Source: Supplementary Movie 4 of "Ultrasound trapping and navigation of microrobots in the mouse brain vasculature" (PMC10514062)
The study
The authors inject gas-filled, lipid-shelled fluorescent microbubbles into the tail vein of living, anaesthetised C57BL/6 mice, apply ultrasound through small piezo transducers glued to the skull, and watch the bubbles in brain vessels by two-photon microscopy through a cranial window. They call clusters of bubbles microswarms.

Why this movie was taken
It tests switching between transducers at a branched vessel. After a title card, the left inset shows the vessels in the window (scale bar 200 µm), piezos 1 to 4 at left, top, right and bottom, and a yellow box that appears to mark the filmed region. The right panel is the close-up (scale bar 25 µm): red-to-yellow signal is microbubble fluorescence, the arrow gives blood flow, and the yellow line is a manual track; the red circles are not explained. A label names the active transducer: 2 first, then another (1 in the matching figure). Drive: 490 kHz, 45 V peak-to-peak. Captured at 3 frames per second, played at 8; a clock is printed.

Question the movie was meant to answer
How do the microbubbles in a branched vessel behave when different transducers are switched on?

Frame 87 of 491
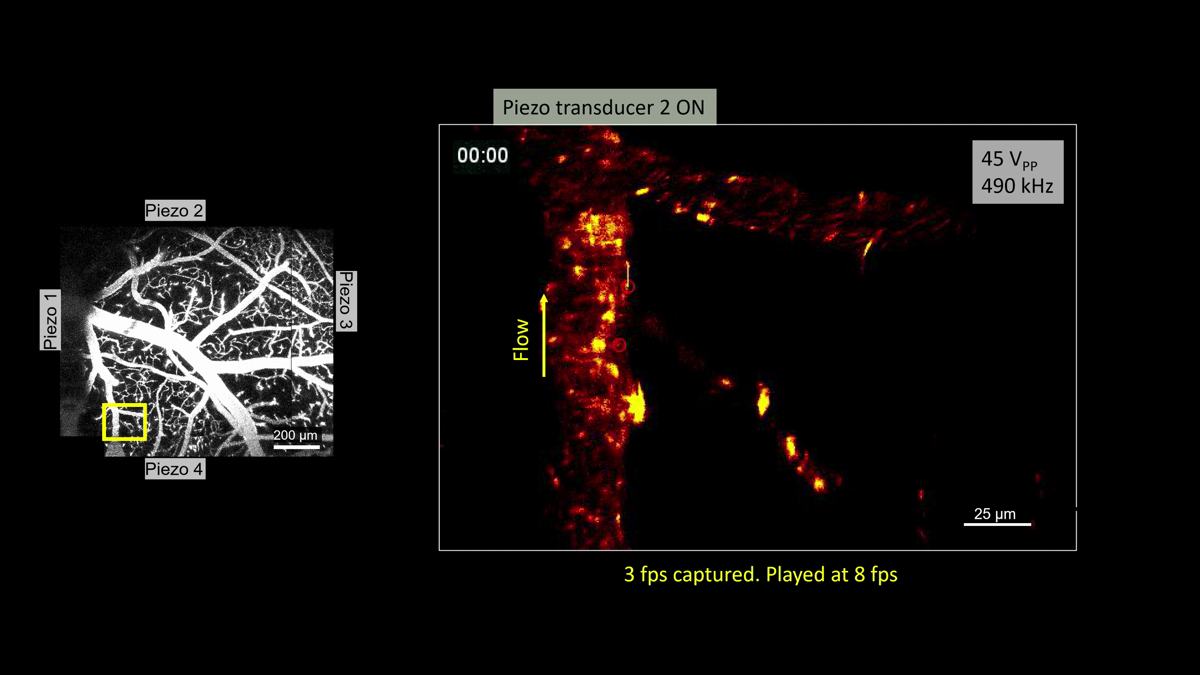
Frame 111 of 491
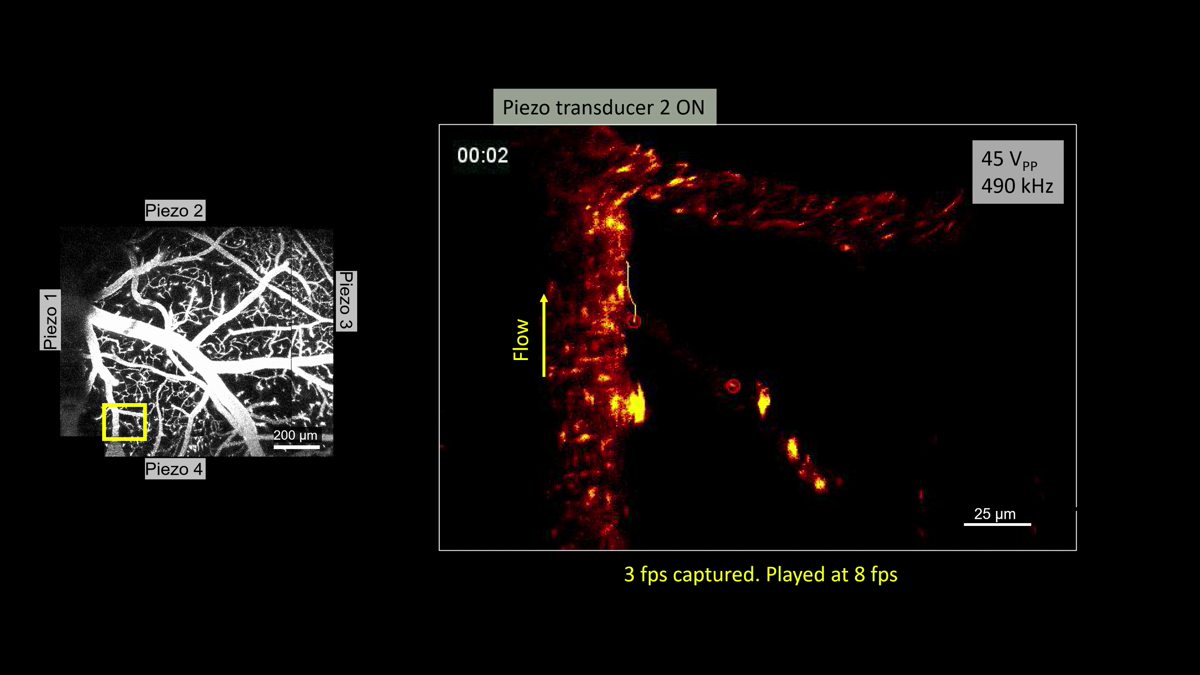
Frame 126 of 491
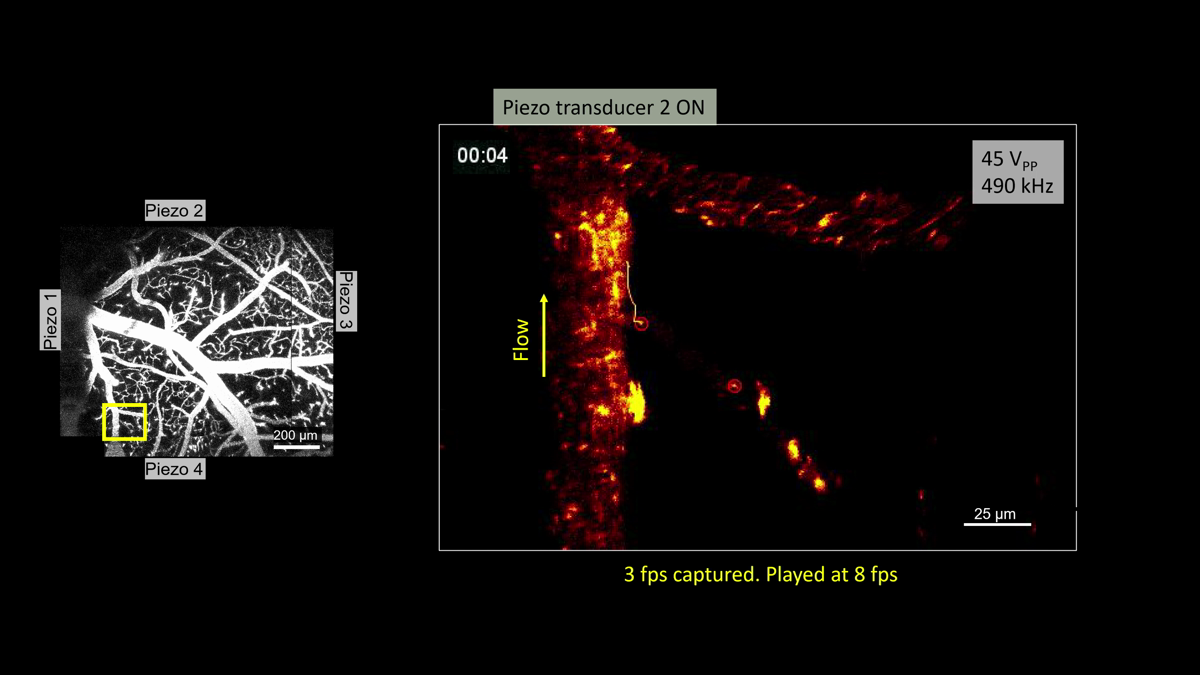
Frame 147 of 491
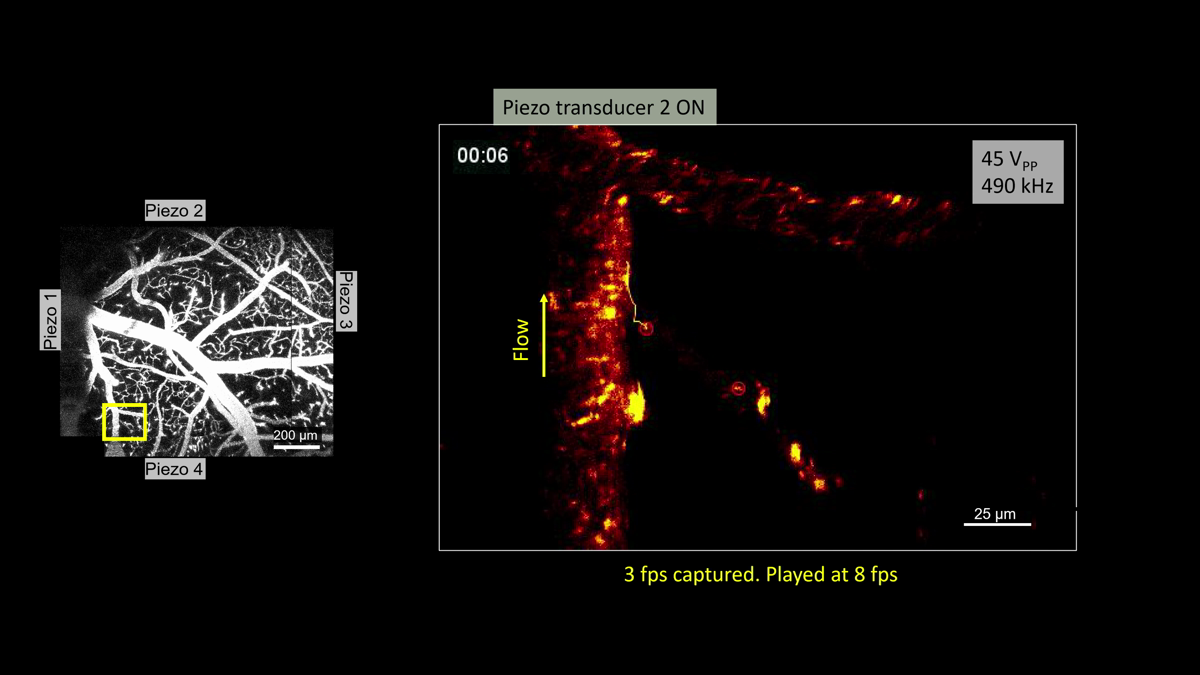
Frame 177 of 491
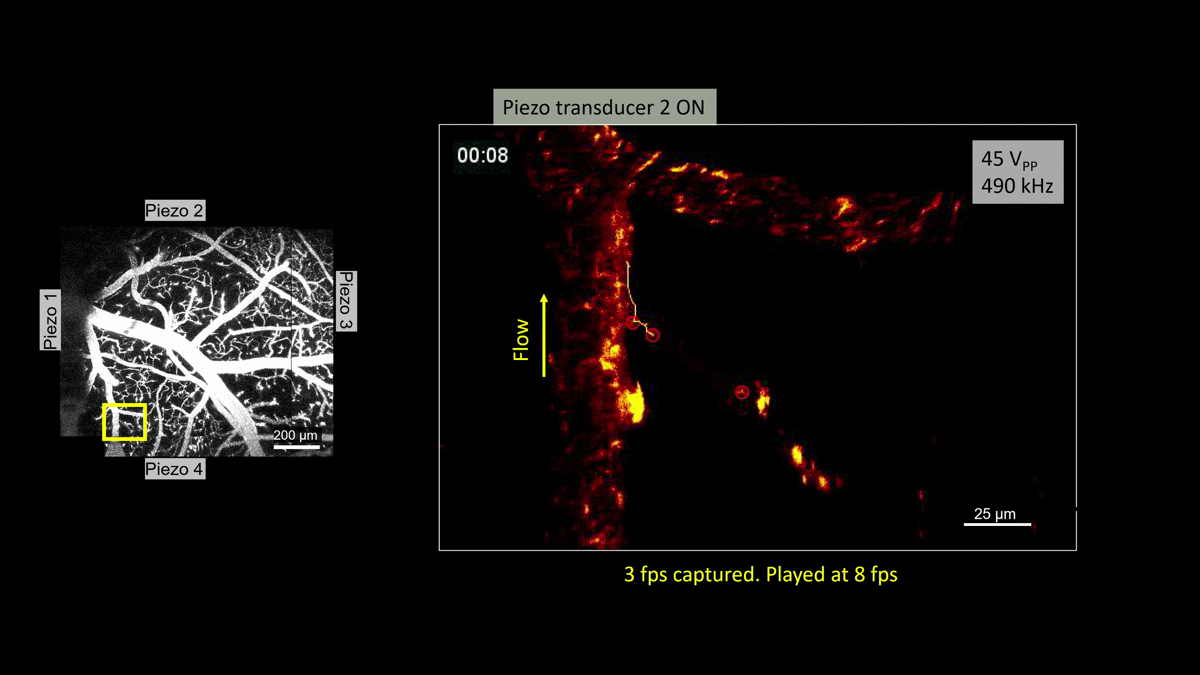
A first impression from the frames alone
Trunk bubbles speed up as the lumen empties, with no change in the drive label. Seen: speed rises from about 25 µm/s in the first seconds to about 60 µm/s by 10–14 s, then exceeds what can be followed between captures. Over the same period mid-lumen fluorescence falls to roughly a third. The displayed drive stays at 490 kHz and 45 V peak-to-peak. Inference: speed may depend inversely on bubble load. Bubbles crowding or partly plugging downstream vessels could raise resistance, with flow recovering as they clear. This would be a transient bubble embolism resolving during the recording. Slow vasodilation or changing acoustic coupling are alternatives.

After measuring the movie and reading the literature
Blood in one brain vessel seems to speed up
In one vessel of one movie, microbubbles creep at about 23 µm/s against the printed blood-flow arrow and then move at least two to three times faster as the vessel dims, but the cause cannot be told from this recording and bubble crowding is only one candidate.

What cannot be tested comes first. This is one vessel in one movie, without ultrasound-off baseline, plasma dye, line scan or drive log. The cause of the change is untested, and 0 of 3 other movies repeat it.

The first reader's observation holds in outline. In the wide trunk the bubble texture moves about 22 px per capture in 4 of 4 early windows, near 23 µm/s, and about twice that over two captures in the first two. The left edge then goes from 12 to 24 to 36 px, about threefold, well above a shuffled null. The core reaches 120 px or more in 4 of 5 late windows, but only just above the null, and one window gives 40. Acceleration is well supported; its final size is not. Mid-lumen brightness falls from 79 to about a third by frame 302, while the upper-right branch stays level and the stuck wall body loses a fifth. Bleaching or gain is an unlikely cause.

Two facts alter the reading. The texture moves downward, against the printed arrow, in 17 of 19 windows, and at first with a curved profile, twice as fast at the centre as at the edges. That suits fluid driven by pressure, though later profiles are irregular. Either local flow was reversed, the arrow is wrong, or bubbles were pushed through opposing blood. The authors' track also runs downward, 'against the flow'. Secondly, the label is weak evidence of constant drive: the description reports a switch from transducer 2 to 1, but this file prints 2 to the end.

Does bubble load set speed? Evidence is mixed. For: opposite trends to frame 266, a brief slowing as brightness rose at 266-319, and leanings in Movies 1 and 3. Against: after 319 lower-core brightness doubles from 14 to 29 while streaks lengthen, aspect 1.18 to 1.62. Dilution alone gives the early relation too: a faster stream carries fewer bubbles per length. Cause and effect cannot be separated.

The nearest known case is in the source paper: incipient clogging with sudden slowing and bubble accumulation, recovering once ultrasound is off. Recovery under continued ultrasound would be new, but a continued, unchanged drive is just what cannot be shown. Searches found no report of this event; only titles and openings were seen.

My conclusion: real speeding-up and dimming, an unresolved cause, and transient embolism as one candidate at 20-25%. Line scans with plasma dye and a drive log, before, during and after ultrasound, would decide it.

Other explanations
(1) Unlabelled transducer switch, about 25%. The description says 2 was turned off and 1 on, but the label stays '2 ON' to the last frame. The track enters the side vessel at about frames 111-126, before the main acceleration. Switch time unknown; not testable. 
(2) Acoustic drift or streaming carrying bubbles against blood that really flows upward, about 10-15%. For: direction away from transducer 2, the printed arrow; the paper's microchannel bubbles moved at about 165 µm/s. Against: curved early profile; the paper gives up to 1.5 µm/s for upstream swarms in vivo. 
(3) Vasodilation, about 5%. Right edge of the lower trunk stays at 171-174 px; the left edge follows brightness, so width is not measured reliably. 
(4) Imaging artefact, under 5%: branch and wall body nearly constant. Bubble destruction could add to dimming but not to speed. 
(5) Arrow misdrawn, making the 'upstream' track downstream: compatible with all of the above; cannot be decided.

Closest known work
Nearest, and the only paper opened: PMC10514062 (source). Same: bubble accumulation goes with slow flow, and flow recovers as bubbles clear. Differs: recovery there follows ultrasound OFF, in vessels mostly 1-10 µm, one near 20 µm; here a trunk about 28 µm wide speeds up under an unchanged but unreliable label, and no plug is visible. What is left as new: only this one unexplained event and the motion against the arrow. Seen only as search openings, not opened: PMC10945333 (bubbles in chick membrane vessels, perfusion shutdown), PMC11798480 (brain-slice microvessels), PMC13264341 (frozen bubble clusters in a microchannel), PMC12486155 (flow changes after bubble-mediated focused ultrasound).

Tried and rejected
Upward motion aliased into downward: rejected for the early phase, since the lag doubles at two captures in the first two windows and speckle is not periodic. Fixed bar near y 270 driving the correlation: masked from a check on; same result. Late speed by correlation: too near the null to quote. Diameter: left edge follows brightness, so dilation neither shown nor excluded. Streak length as a speedometer: assumes slow scan from top to bottom (Movie 2's rightward arrow and down-right streaks fit this), and clusters also lengthen texture; used qualitatively only. First draft of this report said 'no sign of slowing' and 'roughly fivefold' too broadly; narrowed.

